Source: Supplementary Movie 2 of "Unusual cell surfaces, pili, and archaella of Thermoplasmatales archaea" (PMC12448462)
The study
The authors examine two acid-loving archaea, Oxyplasma meridianum and Cuniculiplasma divulgatum, from an order whose members mostly lack the ordered protein coat (S-layer) that surrounds many other archaea. They use electron cryo-microscopy, RNA sequencing and live imaging to study the cell envelope, the surface filaments and whether cells move.

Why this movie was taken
It is one of two live-cell recordings of O. meridianum (strain M1) made to test motility. Cells grown at 40°C to exponential phase (OD600 0.4–0.5) were diluted in prewarmed medium in a glass-bottomed dish and filmed by phase contrast with a 100× oil objective in a heated chamber. There is no fluorescent marker; grey levels are phase contrast only. Single panel. Imaging was done at 40°C, or at 55°C after 1 h at that temperature; which applies here is not stated. Continuous recording; the printed clock runs from 0.000 to 59.700 s. No scale bar is visible in the frames supplied.

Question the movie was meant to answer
Do O. meridianum cells move under these conditions, and if so, how?

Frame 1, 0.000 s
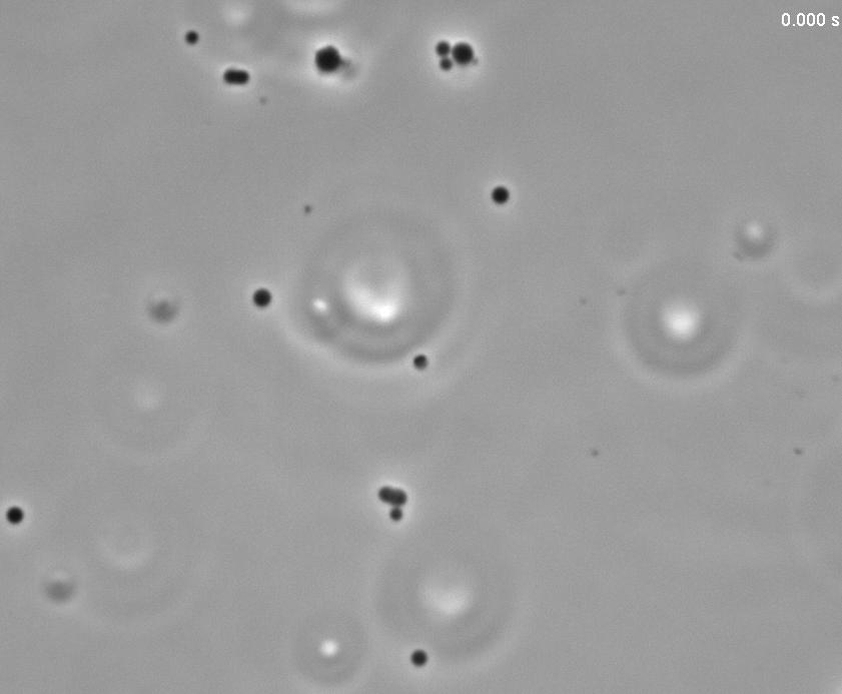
These are cells of *Oxyplasma meridianum*, an acid-loving archaeon whose order mostly lacks an S-layer, leaving the membrane with its lipids and glycoproteins as the main boundary. Round bodies like these fit a flexible envelope, though shape alone cannot show whether an S-layer is present. Electron microscopy of this strain describes cocci of about 1 µm with up to eight filaments resembling pili or archaella (PMC11349054). In other archaea, swimming is driven by the archaellum, a filament rotated by an ATP-powered motor in the membrane, while related type IV pili serve adhesion and, in Sulfolobus, twitching over surfaces (PMC11178815). Such filaments are far too thin for phase contrast, so any motor here must be inferred from how the cell bodies travel. Swimmers should make sustained, directed runs; twitching cells should creep along the glass; passive cells should only jitter by Brownian motion, settle, or drift together with the fluid.

At the start, the population is sparse and mixed. Sharp, dark cocci lie in the focal plane, singly or in small groups; one two-lobed body near a single coccus is probably a dividing cell or an attached pair. Larger dark bodies may be bigger cells or tight clumps. Blurred grey spots and bright-centred rings are probably cells or aggregates at other depths, so a swimmer could enter or leave focus. The tiniest specks could be vesicles or debris. A single frame cannot yet tell swimming cells from suspended or attached ones.

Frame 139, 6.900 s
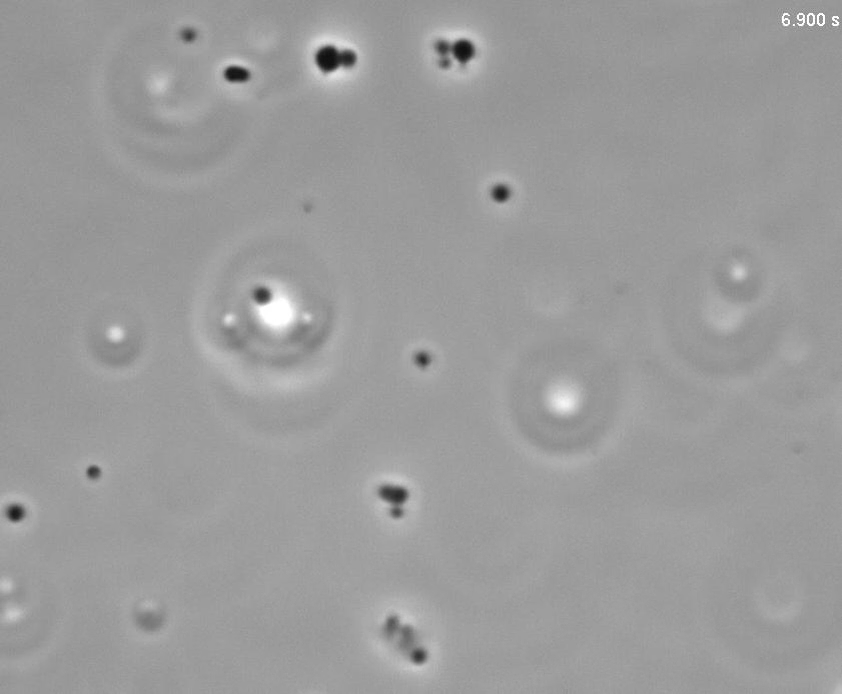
The cells separate into attached and suspended populations, and neither needs a motor to explain its behaviour. The sharp single cocci, the pairs and the small groups keep their places for nearly 7 s, so they are probably held to the glass, perhaps by the bare cell envelope or by adhesive pili. The blurred bodies above them shift mostly in one shared direction: the large ones glide slowly, while the small ones also zigzag and backtrack. That fits Brownian motion of cells carried by slow flow, perhaps convection in the heated chamber, although weak swimming in individual small cells is not excluded.

One blurred body sharpens beside a stationary coccus and proves to be a cluster of several small cells, consistent with sinking toward the glass. This supports reading the large rings as aggregates. The companion that sharpens beside a large dark body is probably not a new arrival: attached cells blur and specks fade as the focus shifts.

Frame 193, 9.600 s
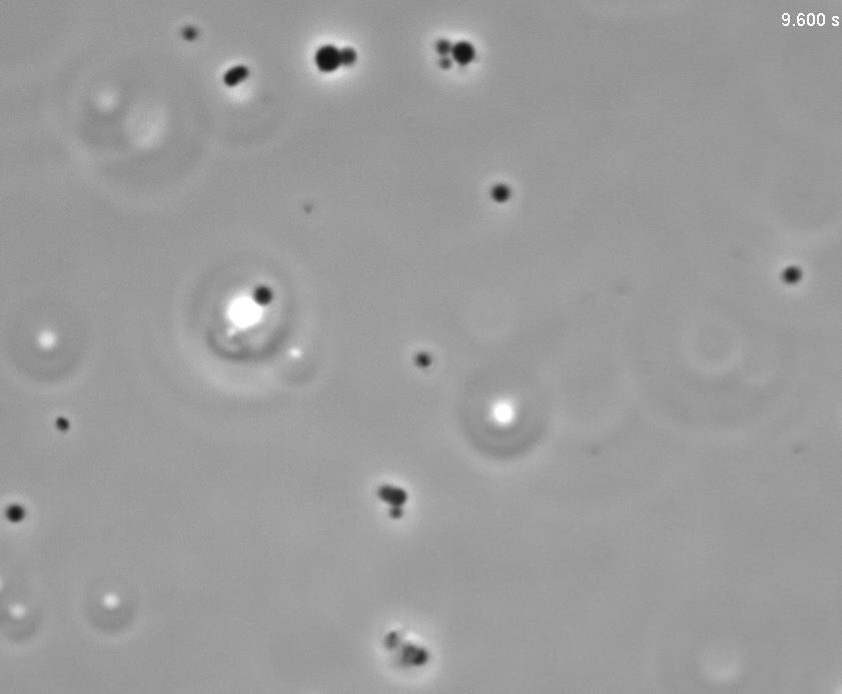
Two small suspended cells now test the passive-drift reading, because they do not follow the slow stream that still carries the large out-of-focus aggregates. A coccus near one edge of the field, blurred until the focus jumped at about 6.9 s, moves obliquely across the stream while passing in and out of focus, and another on the far side travels against it, changing from a bright-centred blur to a sharp dark body as it reaches the focal plane. Each moves only about three cell diameters in 2.7 s, in uneven steps. Thermal motion can do this, especially near the glass where flow is probably slower, so they are candidates for weak swimming, not proof. The first cell also shows that being in focus does not mean being attached.

The two-lobed body pivots on the spot late in the interval, as if loosely tethered. The settled cluster tumbles beside its stationary neighbour and is not carried off, but it sways away from that coccus and back again, so nothing yet shows adhesion.

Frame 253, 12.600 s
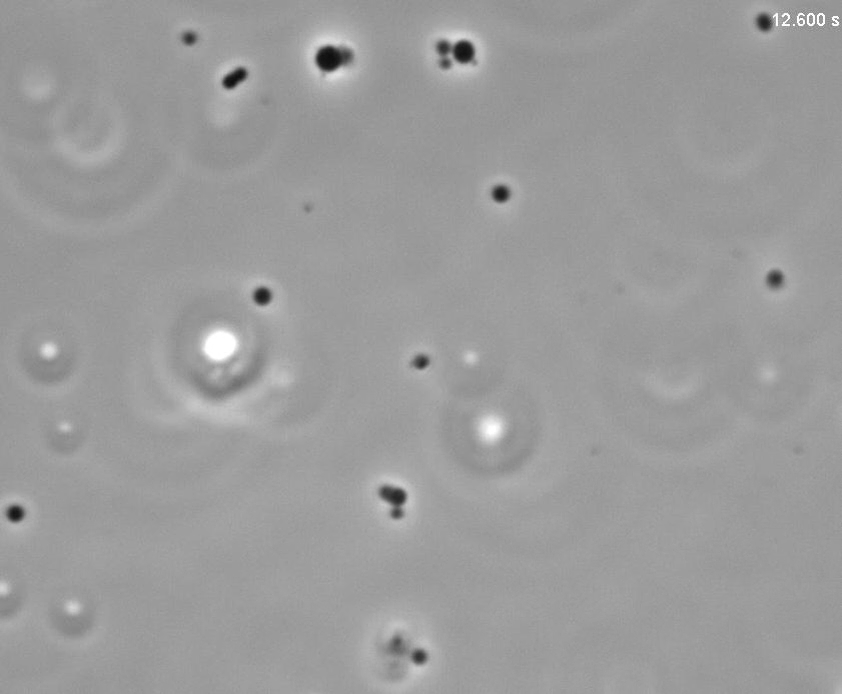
The two candidate swimmers now look more like diffusing cells, because neither keeps its heading. The coccus that climbed across the stream leaves the focal plane within about half a second, then wanders back and forth and ends near where it began. The far-side coccus edges onward, veers sideways and doubles back. A new sharp coccus enters nearby at about 10.6 s and covers roughly two to three cell diameters in its fastest second, partly against the stream carrying the aggregates, then slows. It is the best candidate so far, but such a brief run is still within reach of thermal motion.

The two-lobed body rocks to and fro rather than turning steadily one way, as expected of a loosely held body buffeted by the medium; a rapid spin could be missed. The small companion of a large dark body also swings around it. The settled cluster keeps tumbling, and by 12.6 s most of it has left focus beside its sharp neighbour, so its hold, if any, is loose.

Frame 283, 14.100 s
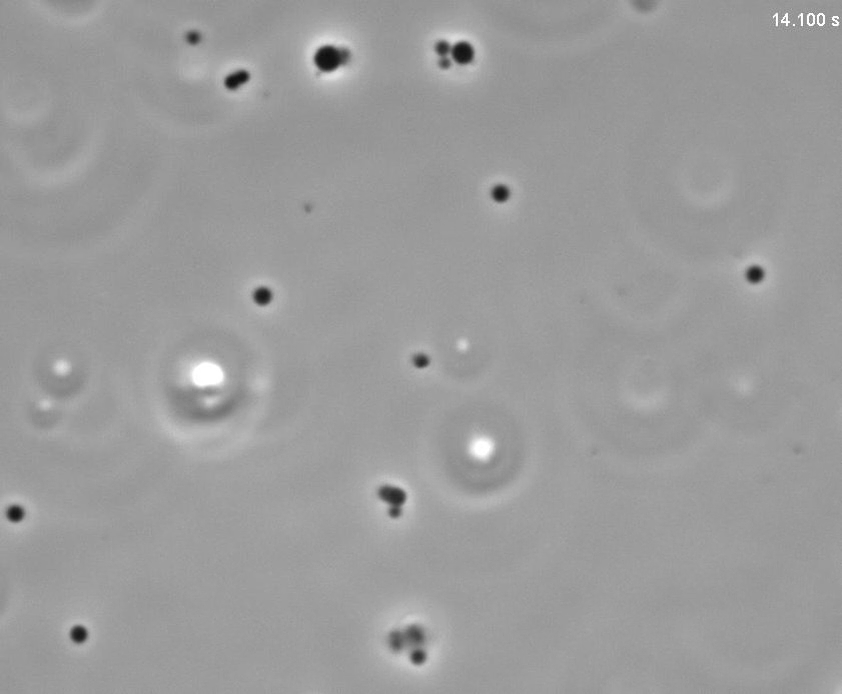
The coccus that recently entered on the far side now makes the first run that looks like active swimming. Starting in focus, it heads along the edge of the field, passes briefly out of view and reappears blurred, having covered about seven cell diameters in 1.5 s without visibly reversing. Its heading lies broadly with the stream, but the aggregates drift at only about one diameter per second. Faster flow at some other depth is also a poor explanation, because the neighbouring far-side coccus, sharp in the same plane, shifts little more than one diameter meanwhile. Propulsion, probably by archaella, explains the run better, although the short gap means identity is inferred.

Other suspended cells still behave like diffusers. The far-side coccus advances about one diameter, then stalls and turns aside. A small out-of-focus cell passes over a stationary coccus without sticking and retreats about two diameters in half a second, showing how large short random steps can be. Near the opposite edge, a blurred cell reaches the focal plane by 13.1 s and then barely moves, perhaps making first contact with the glass. The settled cluster rolls back toward focus beside its neighbour.

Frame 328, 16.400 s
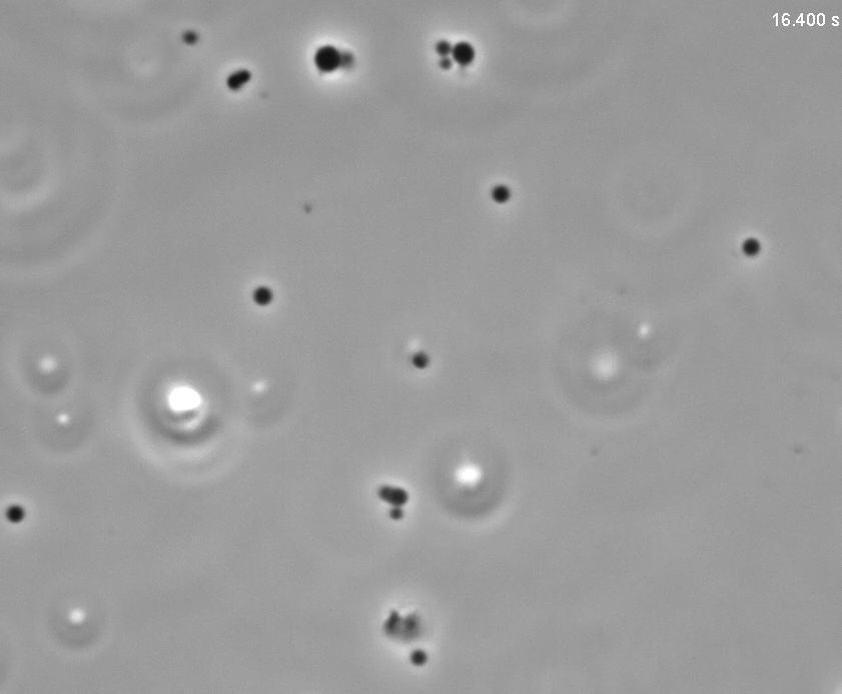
The cell from the upper far corner keeps roughly one heading for about another second and covers some six more cell diameters, so its whole run is about 13 diameters in 2.5 s. Neither diffusion nor the slow stream normally carries a cell of this size so far, and it is very probably swimming with an archaellum-like motor, although none is visible. It slows to one or two diameters per second from about 15.2 s, turns bright-centred and fades by 16 s, so it leaves the plane near the glass; whether it pauses or keeps moving in depth cannot be told. The run follows the stream, so it lacks the stronger test of motion against the flow.

Cells near the focal plane still look passive. The far-side coccus zigzags, and the two-lobed body swings steeply and swings back. A sharp coccus near the opposite edge lifts out of focus by 15.6 s, so any first contact there did not last. The small cell that had retreated from a stationary coccus returns and moves around it, through weak adhesion or repeated chance encounters. The loose cluster shifts slightly away from its fixed neighbour.

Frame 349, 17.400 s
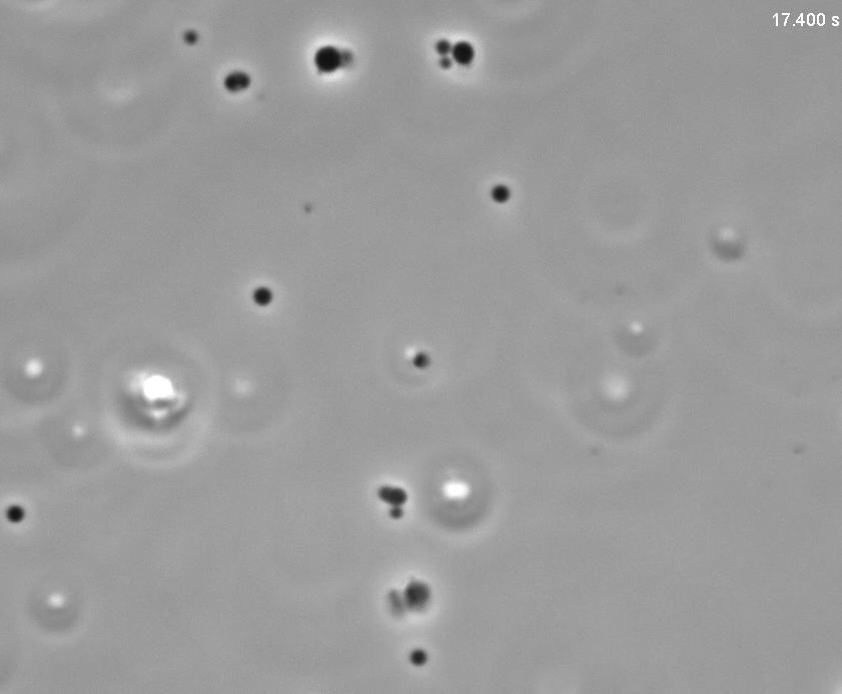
The loose cluster moves away from its fixed neighbour. It rolls at about 16.7–16.9 s, turning a larger body to one side, and ends roughly one and a half cell diameters farther from the coccus. Thermal tumbling plus slow flow can do this; any contact through pili or the bare envelope was too weak or brief to hold it, though one such step does not show that it has left for good.

The far-side coccus again behaves like a diffuser: it edges outward, leaves the focal plane by 16.9 s, then turns back and covers about one and a half diameters in 0.4 s. The small blurred cell beside a central attached coccus moves off about one diameter and returns, favouring chance encounters over a bond. The drifting large aggregate shows several bright lobes, supporting its multicellular nature, although separate cells at the same depth could look like side lobes. Other blurred bodies disagree in heading, so random motion adds to the stream. No cell makes a sustained run here.

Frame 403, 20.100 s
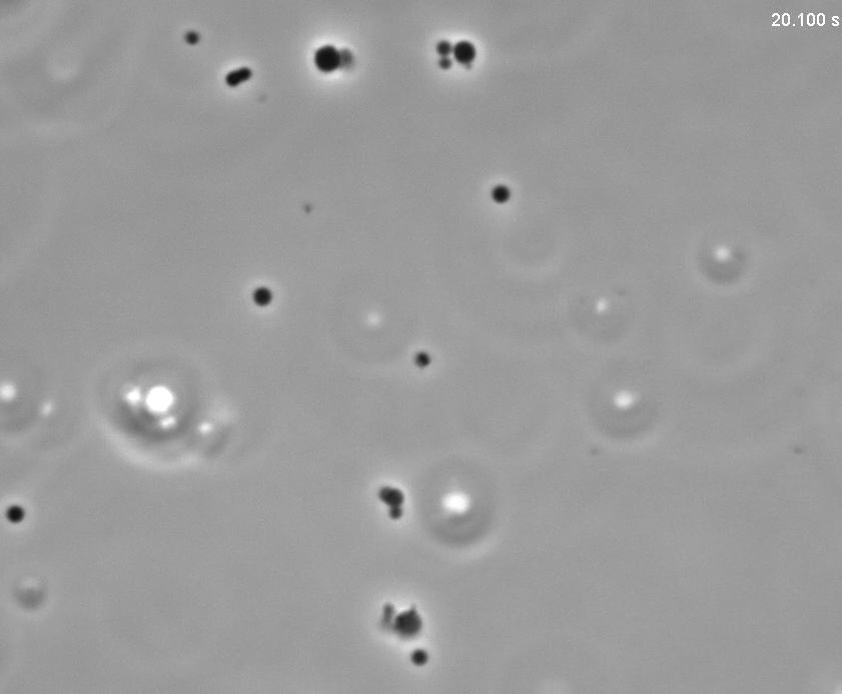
No cell makes a sustained run in this interval, and most displacements reverse, so diffusion plus weak flow remains enough to explain the motion. The clearest test is a small cell on the far side: it rises toward focus while covering about four cell diameters in 1.4 s, then turns back and blurs. A swimmer could reverse like this, but so could a cell pushed at random by the medium.

The loose cluster rolls through several orientations and closes part of the gap to its fixed neighbour, so it probably sits near the glass without a lasting bond.

The small cell beside the central attached coccus touches it again at about 18.3 s, then retreats some three diameters, favouring repeated chance encounters over adhesion. The two-lobed body pivots until its waist is plain, fitting a dividing cell or joined pair held loosely. The central trio rocks but keeps its place.

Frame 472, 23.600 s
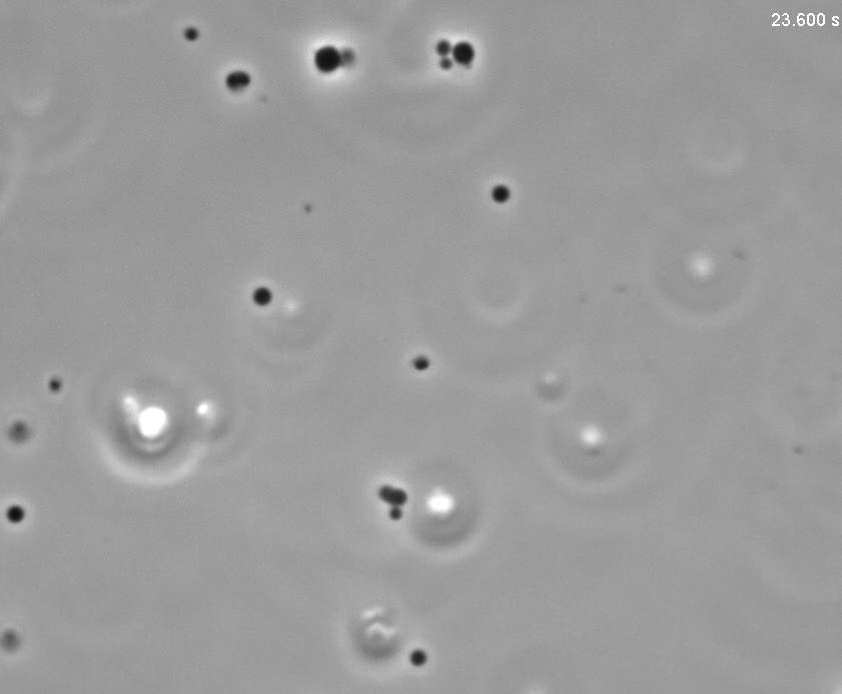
The loose cluster now leaves the focal plane, which settles that it had no lasting hold on the glass. It rolls into a compact dark body by 20.7 s, then turns bright-centred from 21.2 s while its neighbouring coccus stays sharp, so the cluster itself has changed depth, probably by thermal jostling and weak flow.

Suspended cells still give no clear swimming run. One blurred cell, probably the earlier visitor to the central coccus, travels four to five diameters toward another attached coccus, roughly half of it in one 0.6 s step. A far-side blurred cell makes a similar step at that moment but then partly returns. That coincidence could reflect a brief local surge of fluid, or chance.

A small cell beside the largest aggregate moves out about two diameters and back, so at least one of the bodies at its side is probably a separate cell. The two-lobed body keeps rocking in place, and the attached cocci hold.

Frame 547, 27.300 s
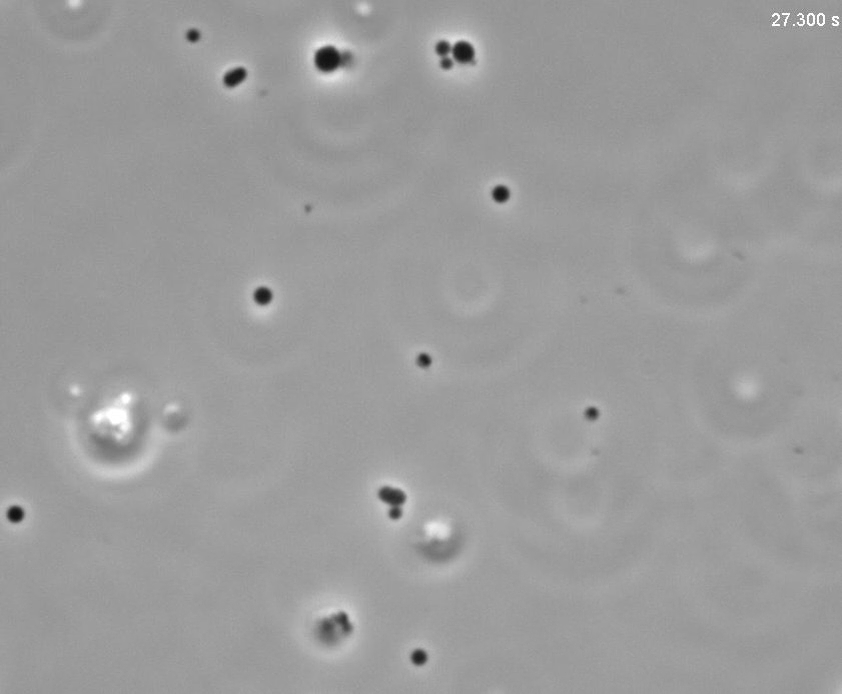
Most suspended cells still move as if jostled and carried, but one blurred body late in this interval behaves differently. A faint wide ring near the far edge, seen from about 26.5 s, shrinks to a bright-centred blur by 27.3 s while shifting about three diameters in 0.8 s without visible reversal, roughly ten times the mean drift. This cell is therefore approaching the focal plane as it travels; so short a step does not prove swimming, but it makes the cell the one to follow.

The far-side small cell still looks like a diffuser: it crosses obliquely about three diameters in 1.2 s, partly against the stream, blurs out of view, and from about 26.3 s lies near focus again, moving less than one diameter while its sharpness varies.

The loose cluster returns toward focus as a group of small dark cells, but about two and a half diameters farther from its neighbour. It moves in the same direction, and nearly as far, as the largest aggregate, which supports slow flow. The bright body beside the central trio also comes nearer focus without joining it. A blurred cell passes around an attached coccus and ends overlapping it, probably at another depth, so contact is unproven. The two-lobed body still rocks in place.

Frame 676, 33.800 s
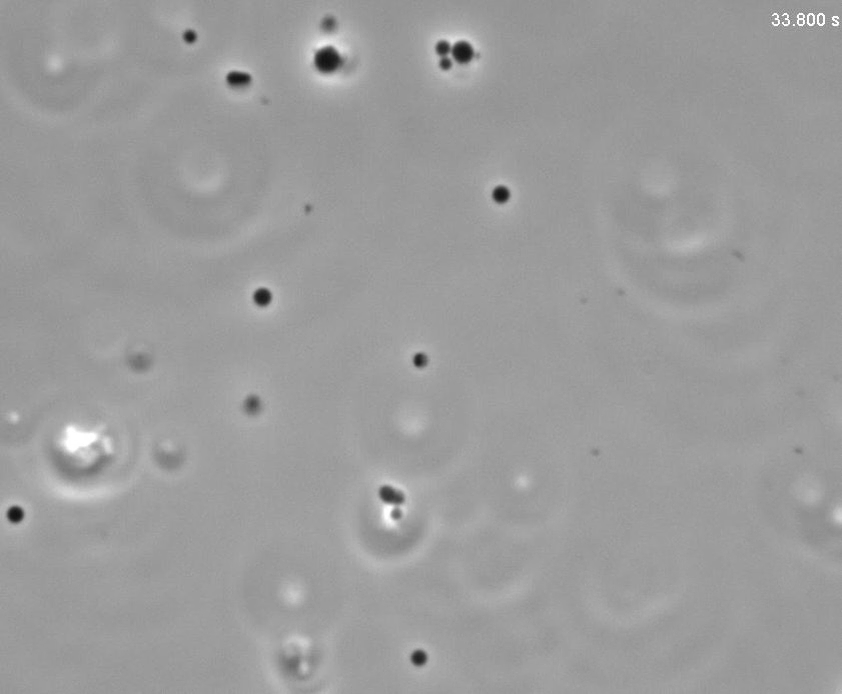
One *O. meridianum* cell now clearly swims. The blurred cell approaching at the far side sharpens by 28.2 s, then follows a broad smooth arc past the central trio and toward the large aggregate. It covers about 36 cell diameters in 6.5 s, at three to four per second while coming into focus and five to eight afterwards, while aggregates drift at well under one and attached cocci hold still. Its shift in 2 s reaches 10–13 diameters, whereas passive bodies in this movie rarely exceed four and a half. The authors also circle this cell at several points along the arc. An archaellum rotated by its membrane motor is the likeliest engine, though unseen; in other microbes, a rotating filament near a surface can bend the path like this.

A second cell enters beyond the aggregate by 30.9 s and moves about nine diameters in 2.7 s on a nearly steady heading, obliquely against the stream, before slowing. That is also farther than the passive bodies travel, so it probably swims too, at about half the speed.

The far-side cell that lay near focus blurs by 29.4 s, so it did not attach. The aggregate's side cell still wanders.

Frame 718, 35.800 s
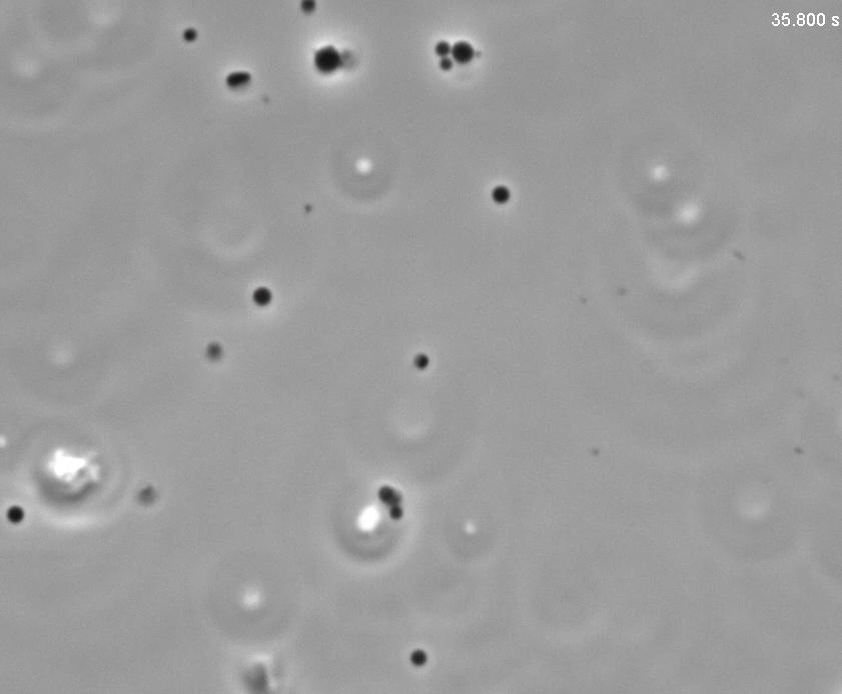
The swimming run continues, and this stretch weakens drift as an explanation further because the cell heads largely against the stream. The swimmer that arced past the central trio covers about 15 cell diameters in 2.0 s, at roughly 6–9 per second. Over the same time the large aggregate drifts only one to two diameters the opposite way. An archaellum remains the likeliest but unseen engine.

The swimmer passes close to an attached coccus and bends its path slightly around it without stopping, from collision, flow around the obstacle or its existing curve. It then runs nearly straight and blurs to a bright centre, so it has changed depth and is no longer held to one plane near the glass.

The second moving cell slows but keeps its general heading: it advances about four diameters in uneven steps and sharpens into focus. This stretch alone could be diffusion, yet it extends the faster travel it began with, so weak or failing propulsion is plausible. The aggregate's side cell still jitters along with it. The bright body beside the trio slides away with the stream while the trio only pivots, confirming that it had not joined.

